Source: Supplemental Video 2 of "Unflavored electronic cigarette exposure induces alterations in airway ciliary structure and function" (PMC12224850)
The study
The authors grow primary human airway basal stem cells from donors without smoking history or lung disease into a layer with ciliated and mucus cells at an air-liquid interface (ALI). They expose the cultures to e-cigarette aerosols and examine cell types, cilia and molecular changes.

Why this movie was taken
It is the exposed example; Supplemental Video 1 is the room air control. The culture received unflavored aerosol (propylene glycol:vegetable glycerin 30:70, 5% nicotine) for 5 min twice a day for 10 days, from about day 14 of ALI. After the last exposure the membrane was cut out, mounted under a coverslip and filmed. Single panel, label-free DIC in grey, no fluorescent marker, 63x oil objective. The methods give 3 s recordings at 400 frames/s; the file has 977 frames. Which donor is shown is not stated. No clock or scale bar.

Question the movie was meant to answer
How do the cilia move in the exposed culture, over how much of the field and at what beat frequency, compared with room air?

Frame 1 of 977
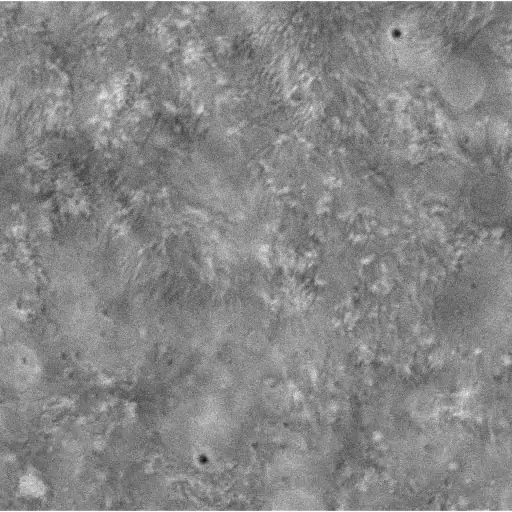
This is a human airway epithelium rebuilt from basal stem cells and viewed onto its apical surface, where multiciliated cells sit among mucus-secreting cells above a basal layer. Each multiciliated cell normally carries a couple of hundred motile cilia. In each axoneme, dynein arms burn ATP to slide microtubule doublets past one another, and the sliding is converted into a bend. A fast effective stroke and a slower recovery stroke, repeated roughly 10 times a second in healthy airway cells, push mucus along. Ten days of nicotine-containing PG:VG aerosol, starting while ciliogenesis was probably still under way, could reduce the number of ciliated cells, shorten or slow their cilia, or thicken the fluid they beat against; the movie tests the motile outcome.

The culture still bears cilia after exposure: unlabelled shafts, seen by refractive-index contrast, form fine slanted streaks in the upper part of the epithelium, and bright granular clusters are probably cilia tips seen nearly end-on. Coverage looks patchy, with smoother, rounded areas that may be secretory or other non-ciliated cells, or cilia outside the thin focal plane. Neighbouring tufts lean in only partly shared directions. One frame cannot tell beating cilia from stalled ones, so motion and frequency remain open.

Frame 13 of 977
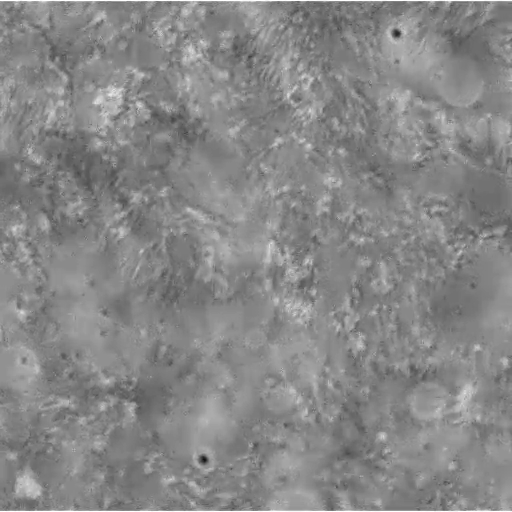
Some ciliated cells in this exposed culture are still motile. Near the centre, a cluster of probable cilia tips shifts steadily in one direction over the interval, and a tuft beside a rounded, smooth-surfaced cell swings from a sideways to a more oblique lean. The outlines of the rounded cells shift by less than the tips do and in no shared direction, so these are local movements and not drift of the whole membrane. The two fixed dark spots cannot show this, because they may lie on the optics. Dynein-driven bending is the likely cause, although fluid pushed by neighbouring cilia could also deflect a passive tuft.

Many slanted shafts elsewhere, including much of the dense upper tufts, change little, so tufts are not all moving alike. That does not yet mean they have stalled. If successive distinct images are 2.5 ms apart, this interval covers only about 15 ms, a small part of a 10 Hz beat, and compression may erase faint motion in the smooth areas. No tuft shows a clear return stroke, so beat frequency and any effect of the aerosol remain undetermined.

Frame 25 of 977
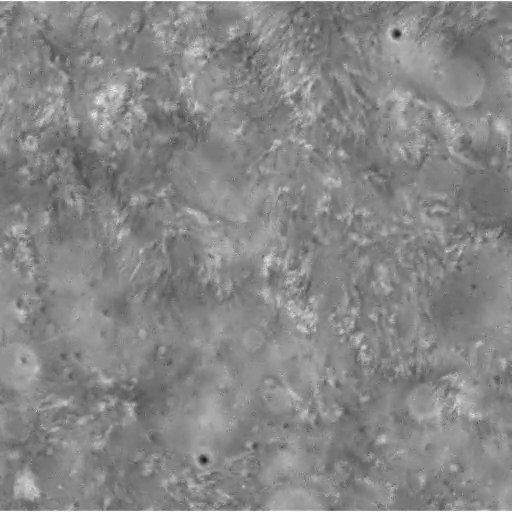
Several ciliated cells are still partway through a sweep, and neighbouring groups are not at the same phase. The central cluster of probable cilia tips continues the way it was heading. Its leading edge slows late in the interval while the tips behind it keep coming up, so the tuft may be bunching toward the end of a stroke. A cell toward the left edge moves the opposite way at the same time, and the smaller cluster beyond the central one advances only slowly. Such offsets could belong to a metachronal wave or to cells beating independently, and no reversal of the central tips has appeared to decide which half-stroke this is.

Beside the rounded, smooth-surfaced cell, the tuft changes from oblique shafts into a broad granular fan that overlaps the cell's edge. Its cilia are probably bending and spreading across their neighbour. Some shafts in the dense upper tufts also look rearranged, so motility may reach further than I noted, although changing compression contributes.

If distinct images are 2.5 ms apart, only about 30 ms have passed since the start, too little for a beat frequency.

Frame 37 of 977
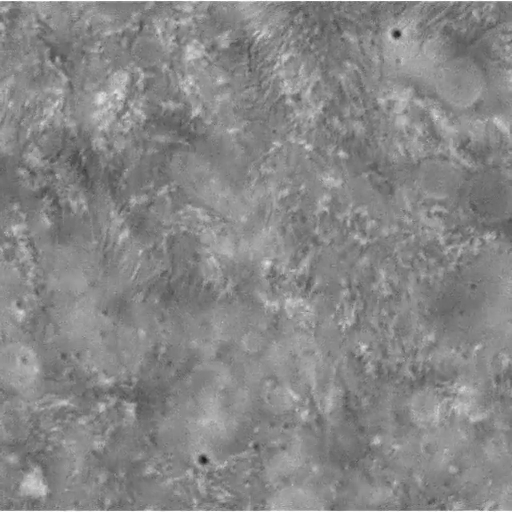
Different ciliated cells are now at different points of their stroke, so beating in this exposed culture is spread over more cells than the first intervals showed, but it is still not shared by the whole field. The central cluster of probable cilia tips, nearly halted before, holds its place and then draws back from its leading edge near the end. Dynein activity has possibly switched sides of the axoneme to begin the return stroke, although tips tilting out of the thin focal plane would look similar.

Below that cluster, a cell's granular tips progressively give way to a soft fan of elongated shafts, as expected if its cilia are swinging flatter. Beside the rounded cell, the broad granular fan breaks up into shafts lying more sideways, perhaps a partial return to the earlier lean. An image-quality change midway exaggerates some of this, but the central cluster and the fan below it keep changing afterwards.

At 2.5 ms per distinct image, about 45 ms have passed, under half a 10 Hz beat. No complete cycle is established.

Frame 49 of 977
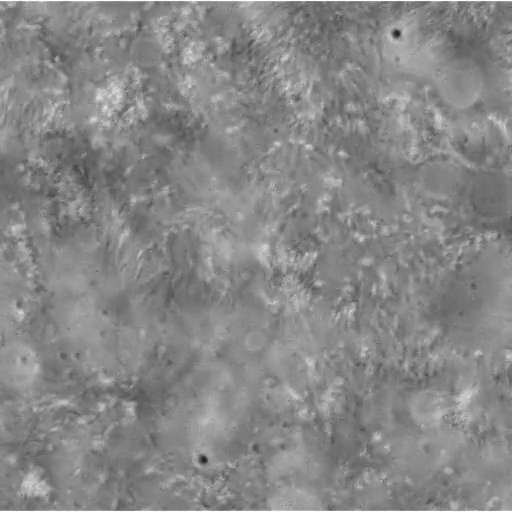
The central ciliated cell now makes a real return movement, the reversal that earlier notes lacked. Its probable cilia tips travel back steadily across the interval, away from the fan-bearing cell below, too continuous a retreat for tips simply tilting out of focus. Dynein activity has probably switched to the opposite side of the axonemes, though which half is the effective stroke stays unclear.

The cell below also reverses: its soft fan of flattened shafts gathers back into granular tips, as if its cilia are rising toward the viewer. Beside the rounded cell, the tuft goes from sideways through oblique to granular again, broadly repeating its first sequence, a possible second beat. Farther up from it, indistinct tips sharpen into a comb of parallel shafts, adding another probably active cell.

Many upper tufts keep their overall lean, and their finer texture changes may be compression. About 60 ms at the stated rate still gives no reliable frequency.

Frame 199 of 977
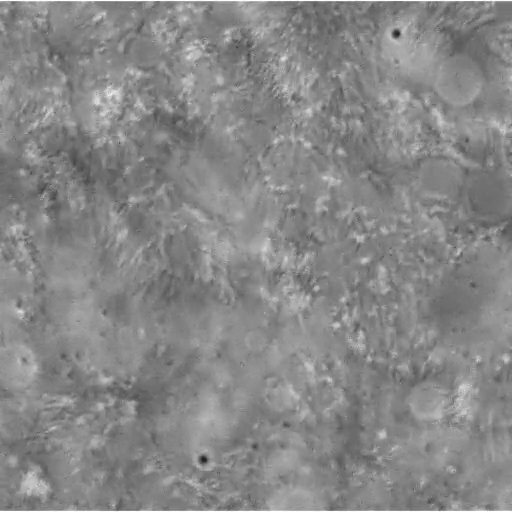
Multiciliated cells in this exposed culture keep up a repeating beat, not a brief twitch. The central cell's cilia tips sweep toward the fan-bearing cell, draw back and return to roughly their starting arrangement within about 48 file frames. The fan-bearing cell beats on a slower schedule: its soft fan has re-formed about every 64 frames since it first appeared, so it does not keep step with the central cell. The tuft beside the rounded cell also cycles, from granular tips through sideways shafts to granular again. Such repetition implies continued ATP supply and regular switching of dynein activity across the axonemes.

If each distinct image is 2.5 ms, the central cycle lasts about 60 ms, or 16-17 Hz, and the fan's about 80 ms, or 12-13 Hz; if the whole file spans 3 s, they are nearer 7 and 5 Hz. My earlier 10 Hz yardstick was therefore only a placeholder.

A cell toward the left edge alternates between granular and smoother surfaces faster still, about every 42 frames. Upper tufts beat too: their tips swing to and fro every 41 to 80 frames under a lean that hardly changes. Rounded cells remain, suggesting no obvious cell loss.

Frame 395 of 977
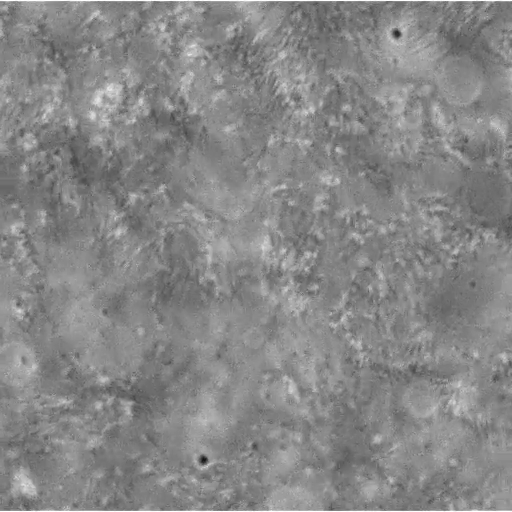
The ciliated cells in this exposed culture are sustaining their beat: about four cycles after the last note, the central cell still completes an out-and-back sweep in about 48 file frames, with no obvious slowing. Its leading tips advance toward the fan-bearing cell over the first quarter or so, linger at the far end, then withdraw. Since neither direction is clearly faster, the effective stroke remains unidentified.

The neighbouring cell keeps its own rhythm and not just its own phase. Its tips are already extended as the central cell sets out this time, and have drawn back by the time the central tips reach their limit, but its fan has been re-forming about every 62 to 64 frames, so that offset changes from beat to beat. Fluid coupling between these two neighbours is therefore too weak to lock them, and no metachronal wave joins them. The tuft beside the rounded cell also cycles, from shafts through a blurred stage to granular tips and back.

Upper tufts are beating as well, some faster and some slower than the central cell, with small swings that leave their lean almost unchanged. Rounded cells persist, so the tissue shows no visible deterioration over this short interval.

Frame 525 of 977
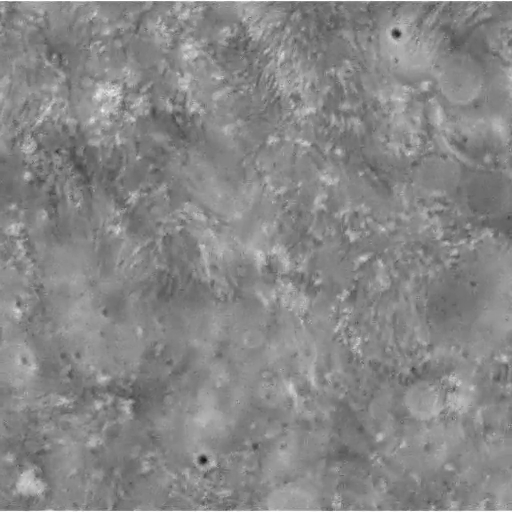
The multiciliated cells keep beating with their individual timing intact. Nearly three cycles after the last note, the central cell still repeats its out-and-back sequence in about 48 file frames, roughly 16-17 Hz if distinct images are 2.5 ms apart, or nearer 7 Hz if the file spans 3 s. The tuft beside the rounded cell repeats in a similar time, but the fan-bearing cell below still takes about 62. Each cell's regularity suggests a stable ATP supply and dynein switching, while the difference between cells points to separate intrinsic rates.

The central cell's leading tips reach the far end quickly and wait there for up to half of the cycle before starting back. Across its whole ciliary patch, however, the advance lasts slightly longer than the withdrawal and neither is clearly faster. Isolated mouse tracheal cilia slow down between a fast effective and a slower recovery stroke (PMC6197291), so the wait could mark the end of the effective stroke, but that remains a guess. Beside the rounded cell, shafts sweep flat across its surface before rising back to granular tips.

Upper shafts also alternate between dotted and elongated as they beat. Rounded cells persist, with no visible deterioration.

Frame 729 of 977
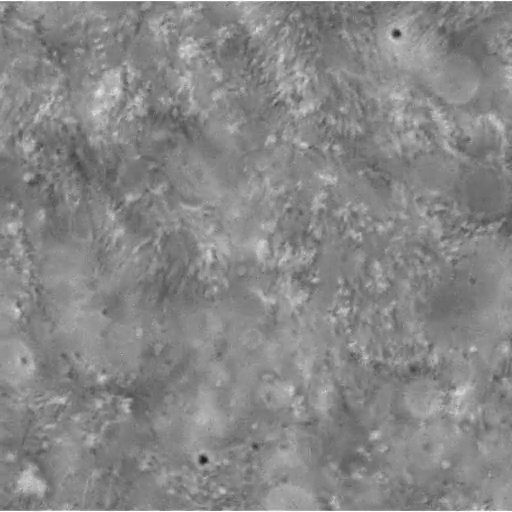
The multiciliated cells are still beating after about four more cycles, so nothing here suggests the exposed epithelium is tiring. The central cell advances its tips toward the fan-bearing cell, holds them there and draws them back by the end, in about 48 to 50 file frames, the same period as before. A granular cell margin beside it flattens into long parallel shafts while the central tips are held out, then becomes granular again. Parts of that margin followed a rhythm of about 62 frames earlier and are now nearer the central cell's, which could mean fluid coupling has begun to pull neighbouring cilia together. Overlapping cilia from two cells with different rates could give the same impression.

The fan-bearing cell below shows no such capture. It keeps its longer cycle of about 62 frames, so its fan meets the central sweep at a different point each time, as expected if the two cells run at their own frequencies.

The rounded cells have all crept a few pixels the same way since the start, less than one per cent of the field, so the whole membrane is probably settling slowly under the lens. No cells are visibly shed. The upper tufts go on beating with their lean unchanged.

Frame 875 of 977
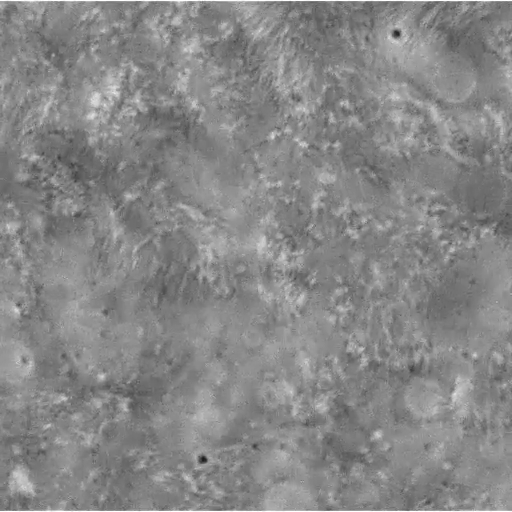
The multiciliated cells go on beating after about three more cycles, with no sign of slowing or tissue deterioration. The central cell's leading tips move out quickly, stay near the fan-bearing cell, then withdraw and nearly recover their starting arrangement in about 48 file frames, so ATP supply and dynein switching are probably still steady. The tuft beside the rounded cell spreads from oblique shafts into a granular fan, breaks up over the cell's edge and gathers again within a similar, slightly shorter time.

Cells do not share one rhythm. The cell toward the left edge alternates from granular tips to smooth and back, and it is granular now but was streakier at the previous note, when the central cell was in nearly the same phase. It beats about every 42 frames, so since then it has completed about three and a half beats against the central cell's three. Such a steady slip means that each cell sets its own frequency, and that fluid coupling across this distance is too weak to lock them.

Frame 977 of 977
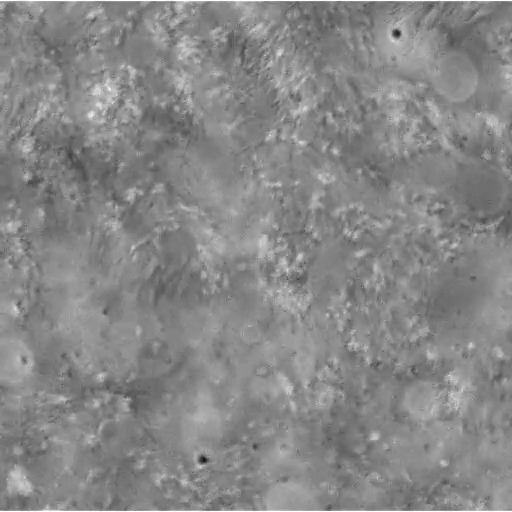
The multiciliated cells beat to the end of the recording, about two more cycles, so ten days of aerosol did not abolish motility in this culture. The central cell advances its tips toward the fan-bearing cell, holds them out, then withdraws and nearly restores its arrangement after about 48 file frames. The granular margin beside it now repeats at nearly the same interval, roughly half a cycle apart, while the fan-bearing cell below continues on its slower cycle. The tuft beside the rounded cell narrows, then spreads again.

The cell toward the left edge ends streakier than when I last noted it, with the central cell near the same phase. That is again half a beat of slip, as its 42-frame period predicts, so the two rhythms remain independent.

The central cell fits 16-17 Hz at 2.5 ms per distinct image, or about 7 Hz over 3 s. Other cells range from about 19-20 Hz down to 9 Hz on the first clock, so one number does not describe this field. Every rate scales with the uncertain clock, but within the file the periods I followed do not lengthen. Beating tufts, including the upper ones, are spread over much of the field between smooth non-beating areas. Whether aerosol reduced frequency or coverage needs matched fields and donors.

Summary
This cultured human airway surface moves fluid with multiciliated cells. In each cilium, dynein uses ATP to slide microtubule doublets, and alternating activity across the axoneme bends it out and back. After ten days of aerosol, many cells kept beating for the whole recording, about 1.2 s if distinct images are 2.5 ms apart, or 3 s by the stated duration. The central cell made about 20 regular cycles of 48 file frames without slowing. Other cells held different periods: about 42 frames at the left edge, 46 near the rounded cell, 62 in the fan-bearing cell, and 41 to 80 or longer among the upper tufts, which beat with little change of lean.

Tissue deterioration was not evident. The whole membrane crept by about one per cent of the field, and so did the room air culture. Neither sweep of the central cell is consistently faster, so the effective stroke remains unknown.

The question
The movie answers this partly. Rhythmic beating is clear and lasts to frame 977. Frequency is well defined per frame but not per second: the central cell beats at 16–17 Hz at 2.5 ms per distinct image, or nearly 7 Hz over 3 s, and the field spans roughly 8–20 Hz on the first clock. With one motion threshold for both files, beating covers about 55% of this field and 49% of the room air field; the median frequency is about 14 Hz here and 11.5 Hz there on the same assumed clock. The exposed field is therefore not visibly slower or barer than its control. One field each, with unstated donors and a coverage figure that depends on focus and threshold, cannot show that the aerosol has no effect. In other work, 50:50 PG:VG aerosol without nicotine lowered beat frequency in human bronchial cultures after five days (PMC10803801).

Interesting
First, neighbouring cells beat at different rates and mostly do not lock. The fan-bearing cell meets the central cell at scattered phases, and the left-edge cell slips by a whole cycle about every 300 frames. Cells may differ in maturity, dynein regulation or load. The room air field also mixes frequencies, so this need not be an aerosol effect. I am confident of the mosaic, not its cause. Label cell borders, map frequency in many fields, and relate it to cilium length.

Second, part of the margin beside the central cell shifts from about 62 frames per beat to about 47 in the second half, and ends roughly half a cycle from the central beat. Fluid coupling could be capturing it, or two overlapping tufts with different rates could be trading visibility as the membrane creeps. My confidence is low. Film longer with focus locked, trace single cilia, and raise medium viscosity.

Third, a bright clump near the lower left edge swings sideways about every 53 frames while creeping with the tissue. It may be a ciliary tuft seen end-on, or mucus rocked by cilia beneath. I am confident of the rhythm, unsure of its identity. Stain cilia and mucins, and refocus through the clump.

